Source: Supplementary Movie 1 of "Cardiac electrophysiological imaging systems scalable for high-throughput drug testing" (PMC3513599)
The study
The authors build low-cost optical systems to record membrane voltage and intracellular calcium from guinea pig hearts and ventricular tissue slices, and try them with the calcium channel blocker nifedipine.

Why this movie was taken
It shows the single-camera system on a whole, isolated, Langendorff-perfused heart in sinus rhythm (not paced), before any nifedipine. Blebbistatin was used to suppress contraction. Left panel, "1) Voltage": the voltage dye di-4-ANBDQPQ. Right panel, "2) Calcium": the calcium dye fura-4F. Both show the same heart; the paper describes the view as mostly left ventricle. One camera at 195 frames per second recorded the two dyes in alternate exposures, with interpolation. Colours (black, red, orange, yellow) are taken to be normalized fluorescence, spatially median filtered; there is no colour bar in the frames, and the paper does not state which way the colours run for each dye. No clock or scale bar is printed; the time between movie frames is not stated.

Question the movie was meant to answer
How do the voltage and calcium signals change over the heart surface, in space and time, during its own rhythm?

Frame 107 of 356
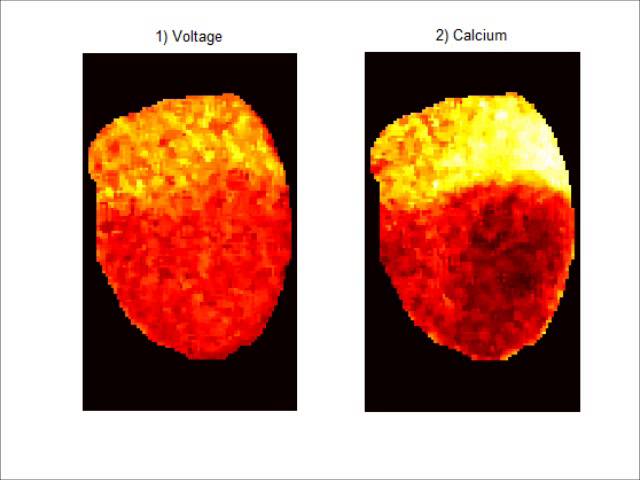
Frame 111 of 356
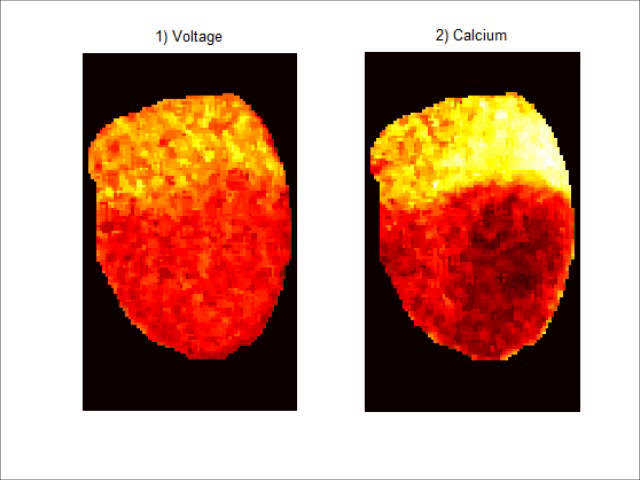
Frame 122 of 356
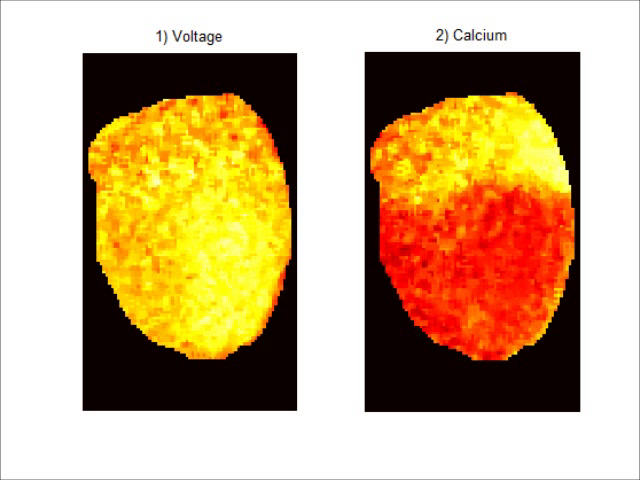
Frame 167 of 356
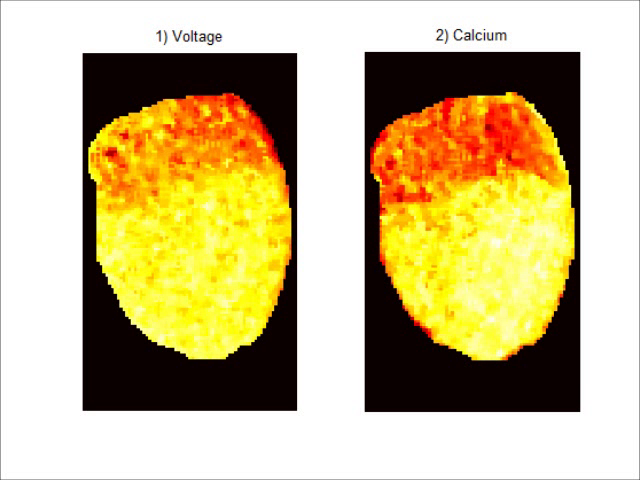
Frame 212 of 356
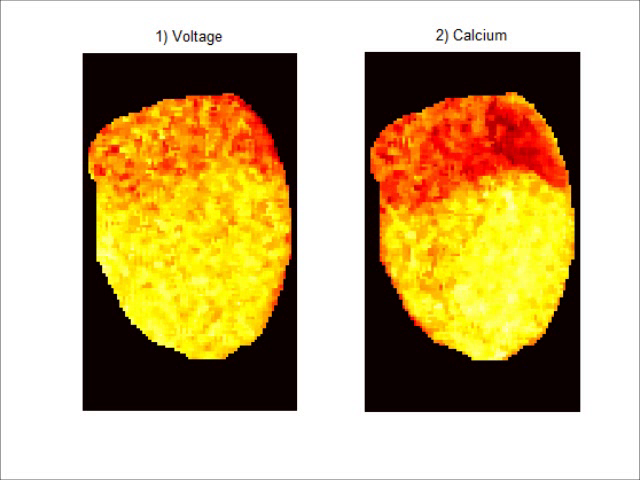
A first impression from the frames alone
Atrial voltage shows a second, ventricle-shaped component that atrial calcium lacks. Seen: atrial voltage is already declining by frame 99. It turns up again as the ventricle depolarizes (107-122), stays raised through the ventricular plateau and falls with ventricular repolarization (257-302). Atrial calcium falls from about 122 and shows no second transient. Established: longer-wavelength voltage dyes collect light from deeper tissue than shorter-wavelength dyes, and guinea pig atrial action potentials are shorter than ventricular ones. Inference: thin atrial tissue lies over or beside ventricle, so its voltage trace mixes two chambers while its calcium trace stays mostly atrial. If so, one heart view gives chamber-pure calcium but chamber-mixed voltage. A drug effect on atrial action potential duration would then be misread as, or hidden by, a ventricular effect. Alternatives are a real late atrial depolarization without detectable calcium release, scattered light from the side, or a normalization effect.

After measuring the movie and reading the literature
Atrial voltage picture carries a ventricular echo
In one beat of one guinea pig heart, the upper chambers' voltage signal rises again when the lower chambers fire and stays up until about when they recover, while calcium at the same places mostly does not; mixed light from the lower chambers is the likeliest but untested cause.

The deciding tests cannot be run on this movie: AV block, masking the ventricle, or an atrial microelectrode. What follows is a firm observation from one beat of one heart, with an inferred cause.

In a beating heart the atria fire first and the ventricles follow. Atrial calcium here mostly shows one transient and a return to rest. Atrial voltage rises, begins to recover, rises again as the ventricles fire, and stays partly raised until the ventricles recover.

Without any model, voltage re-rose in 58 of 65 atrial blocks, though only 29 exceeded twice the noise. Calcium rose in 4 of 65 over the same frames and 14 of 65 at its own later time. A raised plateau was present in 65 of 65 blocks for voltage and 11 of 65 for calcium. Fitting an atrial decay plus a scaled ventricular trace gave voltage weights of 0.43, 0.27 and 0.23 with distance from the groove, and calcium weights of 0.19, 0.00 and -0.02, with voltage higher in 63 of 65 blocks. A more flexible decay kept the voltage weights but weakened the per-block contrast to 45 of 65 and raised border calcium to 0.43. So calcium is not chamber-pure at the border. The component was not tied to the basal-patch side.

Timing points to the ventricle. The re-rise coincides with the ventricular voltage upstroke and precedes ventricular calcium. Shifting the ventricular template by 20 frames or more removes its benefit. This argues against motion and dye bleed-through. A real late atrial depolarization would have to imitate the ventricle's whole time course; that is unlikely but untested.

The likeliest cause is light mixing in the far-red voltage band, above 700 nm, compared with calcium near 500-550 nm, even though blue excitation was chosen to equalize depth. Voltage also reaches farther from atrium into ventricle than calcium does, except within 6 px of the border, where calcium is larger. The route is open. Sideways scatter fits the gradient near the groove; the flat weight beyond it needs light through thin atrial wall, glare or defocus.

Other movies cannot test voltage. Two rhod-2 movies agree that atrial calcium is nearly free of ventricle inside the atrium, but the edge in one is mixed.

The source paper plots only ventricular spots and does not discuss atrial voltage in the passages read. Deep near-infrared signals and multi-tissue traces at the AV junction are known. What is left is a channel contrast across the atrium: a useful caution, and a new case of a known kind.

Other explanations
Real late atrial depolarization without calcium release: for, calcium lacks a clear second transient; against, it would have to copy the ventricular plateau and repolarization and grade from the groove. Not tested directly (needs AV block or a microelectrode). About 6%.

Long intrinsic atrial plateau or slow tail: for, a flexible atrial decay absorbs much of the per-block evidence (favoured voltage blocks fall from 57 to 38 of 65); against, it cannot make the dip and re-rise seen in 58 of 65 blocks. It may inflate the plateau part. About 5% alone.

Motion: for, the right lower basal patch shows a sharp extra calcium peak near frame 115 and later ripples; against, the voltage re-rise is steepest at 115, the ventricle's voltage at 120 and calcium at 130, under blebbistatin. About 4%.

Normalization, filter or display: fixed per-pixel scaling cannot add a second rise; it can exaggerate weights where atrial signal is weak. About 4% as sole cause.

Calcium dye leaking into voltage frames: later and worse template, opposite raw sign (Fig. 2). About 1%.

Far-red lens glare or defocus is a form of optical mixing that I cannot separate from tissue scattering.

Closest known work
Nearest, PMC4400155 (opened, passages): near-infrared di-4-ANBDQBS in rabbit left ventricle; probing-depth constant about 2.1 mm, 90% of light from up to 4.83 mm, with depth and lateral-scatter parts. Same: deep, blurred far-red voltage signals. Differs: red excitation, one chamber, no calcium. Left as new: two-chamber mixing across visible atrium, seen against calcium in the same pixels.

PMC10154624 (opened, passages): rabbit AV junction; one pixel shows atrial, nodal and ventricular upstrokes from different depths, and the ventricular action potential hides Purkinje plateaus. So mixed-tissue traces are known; differs: nodal region, no calcium comparison.

PMC3167353 (opened, passages): parent single-camera method; says wavelengths penetrate differently, and confirms no dye cross-talk by single-dye controls.

PMC3411684 (opened, passages): rat atrial calcium maps, di-4-ANBDQPQ/rhod-2; no such comparison in passages returned.

PMC8971487 (opened, passages): general caution on scatter.

PMC4164003 (opening only): photon-scatter modelling with perfusate-filled cavities.

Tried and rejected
Upstroke-only slope weights: confounded by atrial repolarization (0.73 far right against 0.36 in the joint fit). Detrended calcium decline weights: noise-dominated. The earlier '65 of 65 blocks, voltage weight above calcium' is withdrawn as a headline: it is 63/65 with a free decay and 45/65 with a two-exponential decay. Exact lag: rejected, under-sampled. Basal-patch side gradient: not found. Even glare over the whole image: disfavoured, not excluded. Weight against raw atrial brightness: not possible without calibrated images.

